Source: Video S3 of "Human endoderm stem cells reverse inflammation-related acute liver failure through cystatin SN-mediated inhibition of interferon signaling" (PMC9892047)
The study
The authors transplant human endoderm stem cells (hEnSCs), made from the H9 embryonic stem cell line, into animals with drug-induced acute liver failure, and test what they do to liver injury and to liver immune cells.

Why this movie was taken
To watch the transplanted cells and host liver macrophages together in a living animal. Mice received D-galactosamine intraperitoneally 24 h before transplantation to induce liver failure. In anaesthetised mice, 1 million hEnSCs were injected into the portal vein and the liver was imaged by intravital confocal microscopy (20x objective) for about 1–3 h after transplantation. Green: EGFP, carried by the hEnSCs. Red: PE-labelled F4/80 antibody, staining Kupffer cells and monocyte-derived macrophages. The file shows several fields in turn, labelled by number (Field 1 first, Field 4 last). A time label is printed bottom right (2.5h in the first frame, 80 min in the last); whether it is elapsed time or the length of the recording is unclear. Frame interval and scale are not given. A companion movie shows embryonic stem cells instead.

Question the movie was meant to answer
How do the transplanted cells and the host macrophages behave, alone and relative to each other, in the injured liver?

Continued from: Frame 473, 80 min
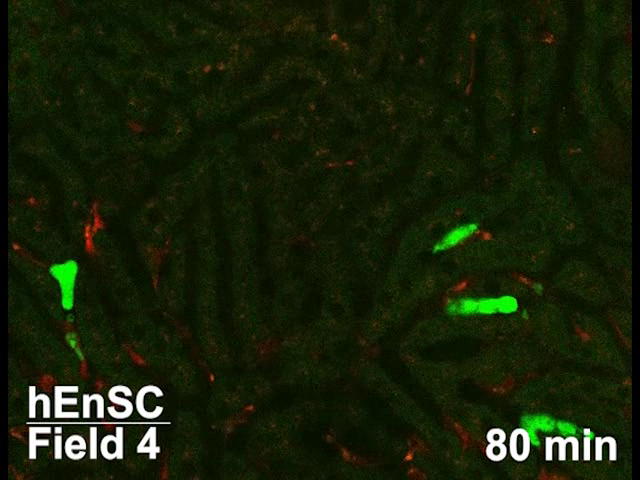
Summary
Portal blood carries hEnSCs into sinusoids patrolled by F4/80-positive macrophages. The human cells deform to fit these channels, while most macrophages stay in place and meet whatever arrives.

In Field 1 (2.5h), a long hEnSC body, probably several cells in file, advanced as its rear withdrew. It nearly stalled against a forked macrophage, swelled into a bulb, then its tip pushed forward slowly beside a lagging lobe and stopped. Two sudden jumps in depth and position suggest breaks in the recording. Contact lasted, but the macrophage did not close around the graft.

In Field 2 (1.5h), a rod-shaped piece drew back, then slid to a branched macrophage and stalled. A dimmer oval EGFP body remained within or beside another macrophage, and far away an F4/80-positive cell travelled along a sinusoid. In Field 3 (1h), one compact hEnSC stayed lodged while a macrophage lengthened a process to its flank and edged closer. In Field 4 (80 min), several moulded pieces stayed put. Some changes partly reversed, pointing to focus shifts, but one oval body lost part of its EGFP profile and gained a tail beside macrophage signal.

Labels may give elapsed time or recording length, so these fields cannot be ordered as stages.

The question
The movie answers this partly. hEnSCs lodge in sinusoids, change shape and sometimes move: Field 1's early frames show this best, with a smaller back-and-forth movement in Field 2. Whether they crawl or are pushed by blood is unresolved. Resident macrophages are mostly stationary and often touch the graft, as in Field 1's later frames and Field 4's spindle tip. Field 3's macrophage is the best sign of approach, though a changing plane could imitate some of it. Mobile F4/80-positive cells and brief flashes in Fields 2 to 4 were not directed at grafts. No complete uptake was seen, whereas Kupffer cells can engulf antibody-targeted B cells within minutes (PMC5048169). The oval bodies in Fields 2 and 4 are the only reasonable candidates for engulfment, and both remain ambiguous. Single optical planes, focus drift, breaks and few cells limit the answer. These frames cannot show whether contact changes macrophage state or liver injury.

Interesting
1. Field 1's graft advanced with rear withdrawal and a bulbous front, then split into lobes at an obstacle. This could be pressure-driven, actomyosin-based motility or passive pushing by blood. The movement is clear, its cause uncertain; the rod's reversal in Field 2 argues against a steady push there. Image an actin reporter and labelled plasma together, and compare myosin-inhibited hEnSCs and deformable beads.

2. Small EGFP bodies lie near larger grafts or macrophages in Fields 2 and 4. The Field 4 body beside a macrophage is smaller than most measured hepatocyte nuclei and may be a fragment; the Field 2 sphere is slightly larger than most and could be a whole rounded cell. Macrophages may sample such pieces rather than whole grafts. Confidence is low, because neither shedding nor uptake was seen. Use fast z-stacks, a human membrane label, a pH-sensitive reporter and lysosome staining, with ungrafted livers as an autofluorescence control.

3. Lodged hEnSCs appear to fill sinusoids in Fields 1 and 4, so they could block local flow and keep macrophages in prolonged contact. Lodging is well supported; blockage is a guess, and passing F4/80-positive bodies suggest other sinusoids stay perfused. Inject fluorescent dextran, measure flow around each graft, and compare macrophage activation reporters beside hEnSCs and inert beads.

4. Field 3's macrophage may be probing a lodged cell in response to a local signal. One cell cannot establish this. Track macrophage processes in z-stacks around hEnSCs, embryonic stem cells and beads, and score approach against random movement.

